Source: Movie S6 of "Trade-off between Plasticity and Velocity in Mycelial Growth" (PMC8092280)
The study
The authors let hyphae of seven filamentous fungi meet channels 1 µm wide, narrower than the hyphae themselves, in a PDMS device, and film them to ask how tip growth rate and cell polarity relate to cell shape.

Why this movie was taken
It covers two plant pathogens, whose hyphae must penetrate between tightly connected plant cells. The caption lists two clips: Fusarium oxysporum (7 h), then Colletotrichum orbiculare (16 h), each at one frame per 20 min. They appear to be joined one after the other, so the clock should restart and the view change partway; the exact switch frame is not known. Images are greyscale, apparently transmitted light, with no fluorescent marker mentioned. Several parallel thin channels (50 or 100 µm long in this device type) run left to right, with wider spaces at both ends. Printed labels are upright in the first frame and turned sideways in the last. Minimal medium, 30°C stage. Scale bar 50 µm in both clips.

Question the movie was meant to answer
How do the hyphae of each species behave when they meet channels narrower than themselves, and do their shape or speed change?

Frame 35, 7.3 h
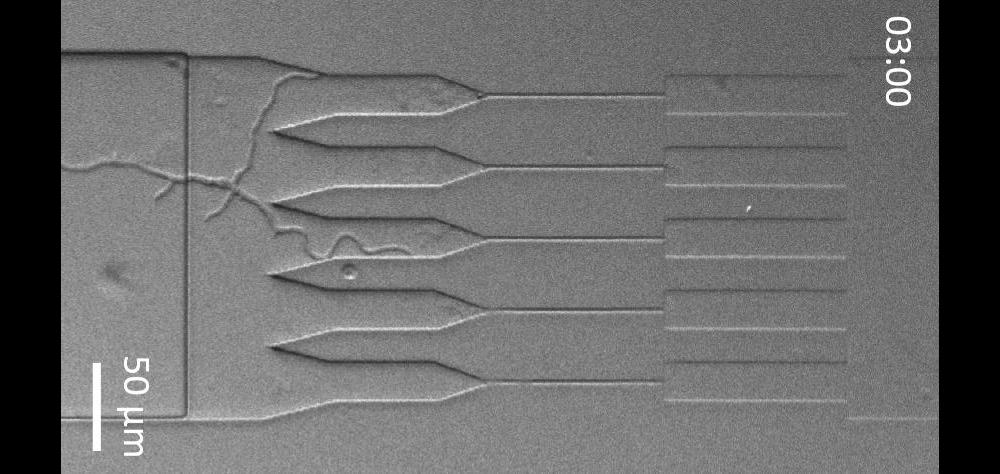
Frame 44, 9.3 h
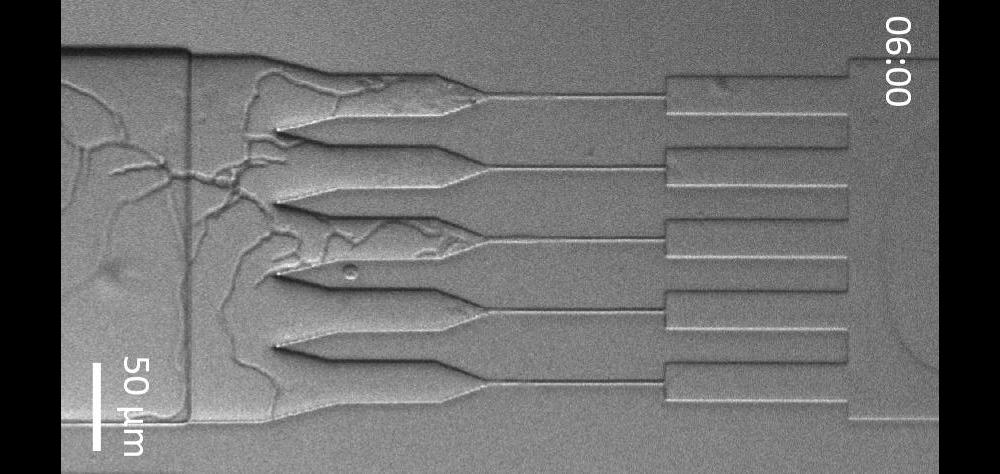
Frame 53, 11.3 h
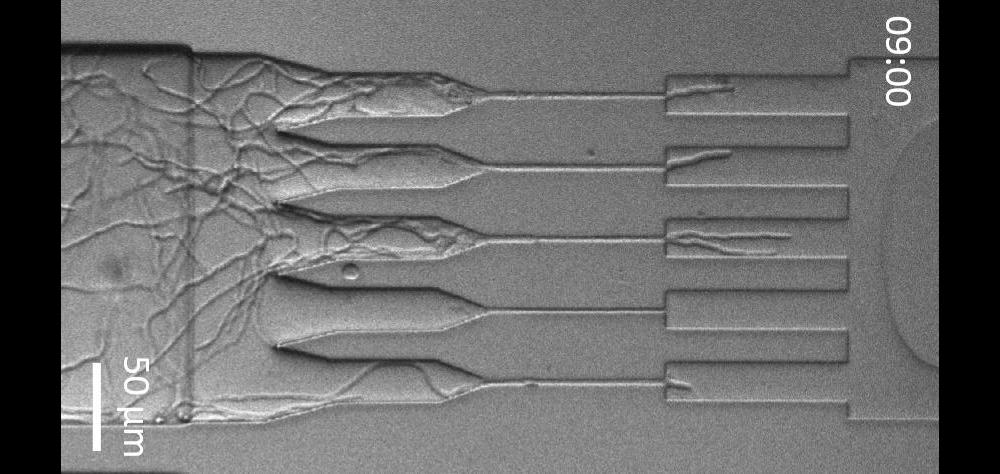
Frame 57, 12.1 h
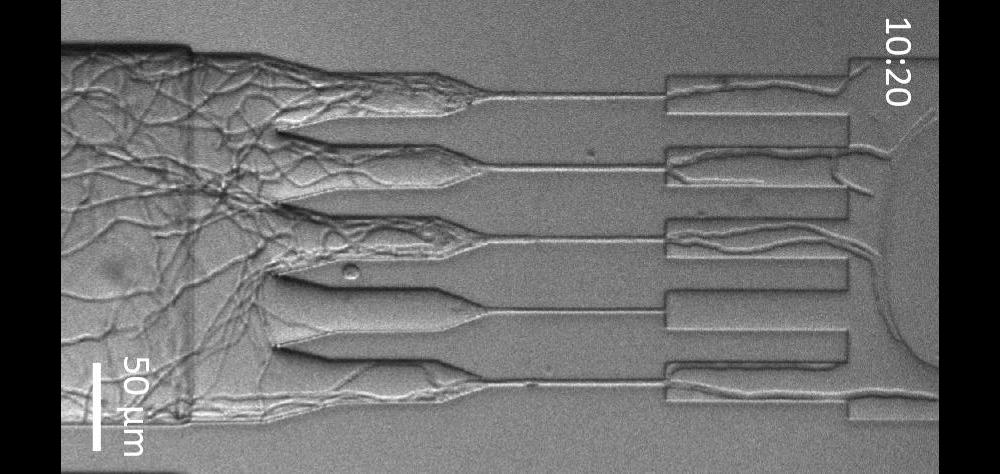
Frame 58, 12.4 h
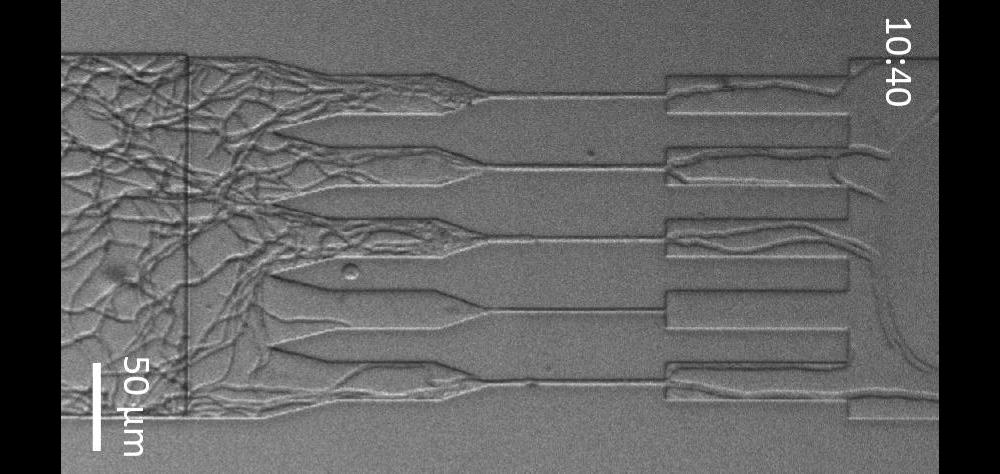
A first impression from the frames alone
Channel transit time differs several-fold and follows how fast the tip was growing before entry. Frames: the third hypha entered by 04:00 and emerged near 08:00, and the top one was also slow. The second and fifth arrived at about 1.4-1.8 µm/min, crossed in about an hour at 1.6-1.7 µm/min and hardly slowed. Fusarium gives partial support: its fast top arrival crossed quickest and its stalled second hypha slowest, but its fast fourth arrival slowed. Inference: a tip backed by a larger mycelium may have surplus turgor or vesicle supply, so the constriction limits only poorly supplied tips. The same 1 µm geometry would then slow a young colony but not an older one. The first crossings may also have cleared or conditioned the device. Only two cases of each kind, and fronts are read from wall contrast.

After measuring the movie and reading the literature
Some hyphae cross identical narrow channels slowly
In one film, four hyphae of the same fungus crossed four equal 1 µm channels, two in about an hour and two in three to four hours, but how fast a tip arrived did not reliably predict which, and the two slow ones were still slower than the two fast ones after they came out.

What counts against the finding comes first. The proposed rule, that fast arrivals cross fast, fails in one of five Colletotrichum lanes and in both Fusarium lanes I could measure, and nothing in the film tests turgor or vesicle supply.

The crossing-time difference itself is real. Of four completed Colletotrichum crossings, two were slow and two fast. I read fronts as a step in wall contrast, with the empty fourth channel as focus control. The third lane was entered by 04:00 and had tips outside at 08:00, a mean of 0.43 µm/min; the top lane took about three hours; the second and fifth took about one, at 1.7 µm/min. A focus excursion in frames 39-42 fades empty channels as well, so those frames were not used.

The third hypha approached at 1.0-1.3 µm/min, overlapping the second (about 0.8-1.4, by eye), yet crossed four times more slowly. In Fusarium one tip fell from about 1.6 to 0.6 and another from about 1.2 to 0.4. Two of two A. oryzae lanes were not slowed. The fourth Colletotrichum lane, entered last from the densest mycelium, stopped part-way and did not move in the last five frames, which does not favour a big mycelium as rescuer, though late depletion is possible.

A comparison not in the original note is more informative. Outside, in the same wide chamber at overlapping times, the two slow-lane tips grew at 0.90-0.94 µm/min and the two fast-lane tips at 1.61-1.63. The fast tips looked thicker (3.7-4.0 against 2.6-3.4 µm), while widths measured before entry were similar. So the difference is not made by the channel walls alone. But the top-lane tip was simply back at its approach speed, secondary tips in the fast lanes were intermediate, entry time is confounded with class, and Fusarium does not show the same match. Cause remains untested.

The paper says these hyphae keep their growth rates and plots one kymograph, 83, 95 and 97 µm/h, which fits a fast lane; the slow third lane appears only in the stills. Its own speed result, in N. crassa, has the opposite sign (text; the Fig. 4 image was not seen). A later F. oxysporum study links growth and pass rate between mutants. What is left as new is a within-colony split in four hyphae: modest, and ordinary hyphal variation is a sufficient account.

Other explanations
1. Approach speed (surplus turgor or vesicle supply) sets channel speed. For: 4 of 5 Colletotrichum lanes are loosely in order (lane 5 fastest both ways; lanes 1 and 4 slow both ways; lane 2 imprecise). Against: lane 3, and 2 of 2 Fusarium lanes. Turgor and vesicles are untested. Probability about 0.15.
2. Colony age, mycelium size, or time in the device. For: the two slow crossers entered at about 4-5 h, the two fast at about 8 h; the lane 1 front speeds up late. Against: outside, at overlapping times, lanes still differ about 1.8-fold; lane 4, with the most mycelium behind it, stalled (late depletion could explain that). Age and class are fully confounded in the 4 crossings. Probability about 0.25.
3. Lane geometry or debris. For: a particle at the mouth of lane 1; a mark at x about 537 in lane 3. Against: the difference continues in the wide chamber; lane 5 also has a mark near x=532 and was fast. Width and height are below resolution. Probability about 0.12.
4. Focus or contrast artefact: explains frames 39-42 only, not entry and exit times. Probability below 0.05.
5. First crossers condition the device: not testable here.

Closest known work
Nearest opened: PMC8092280 (source). Same: this film; relates approach speed to passing in N. crassa, with the opposite sign. Differs: pass or fail rather than crossing time; no slowing reported in C. orbiculare. PMC12345142 (opened, selected passages): F. oxysporum mutants in 1 µm channels; across strains, pass rate rises with growth rate (0.75) and falls with width (-0.74), with growth rate inside and outside plotted (figure not seen). Differs: between strains, not hyphae of one colony. Seen only as search results: PMC12456952 (A. oryzae hyphae thicken with time), PMC7481688 (single hyphae in confinement), PMC6775140 (hyphal trait trade-offs across species). Left as new: only the within-colony split in crossing time and its match to speed outside, in 4 hyphae.

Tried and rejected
Wall amplitude in frames 39-42 as a front marker: rejected, empty lanes fade too. Width by column maximum locked onto walls, replaced by centre-line profiles. Approach speed as the predictor: fails on lane 3 and on 2 of 2 Fusarium lanes. Colony age alone: does not explain unequal speeds outside, but stays confounded with class. A. oryzae as positive control for front reading gave clean steps: lane one about 30-37 px/frame early, 45-48 late and outside; lane two about 45 px/frame in the channel, about 55 outside. Not run, as calls were exhausted: S1 and S7 measurements, lane 2 width before entry, the Fig. 4 and S1 images.

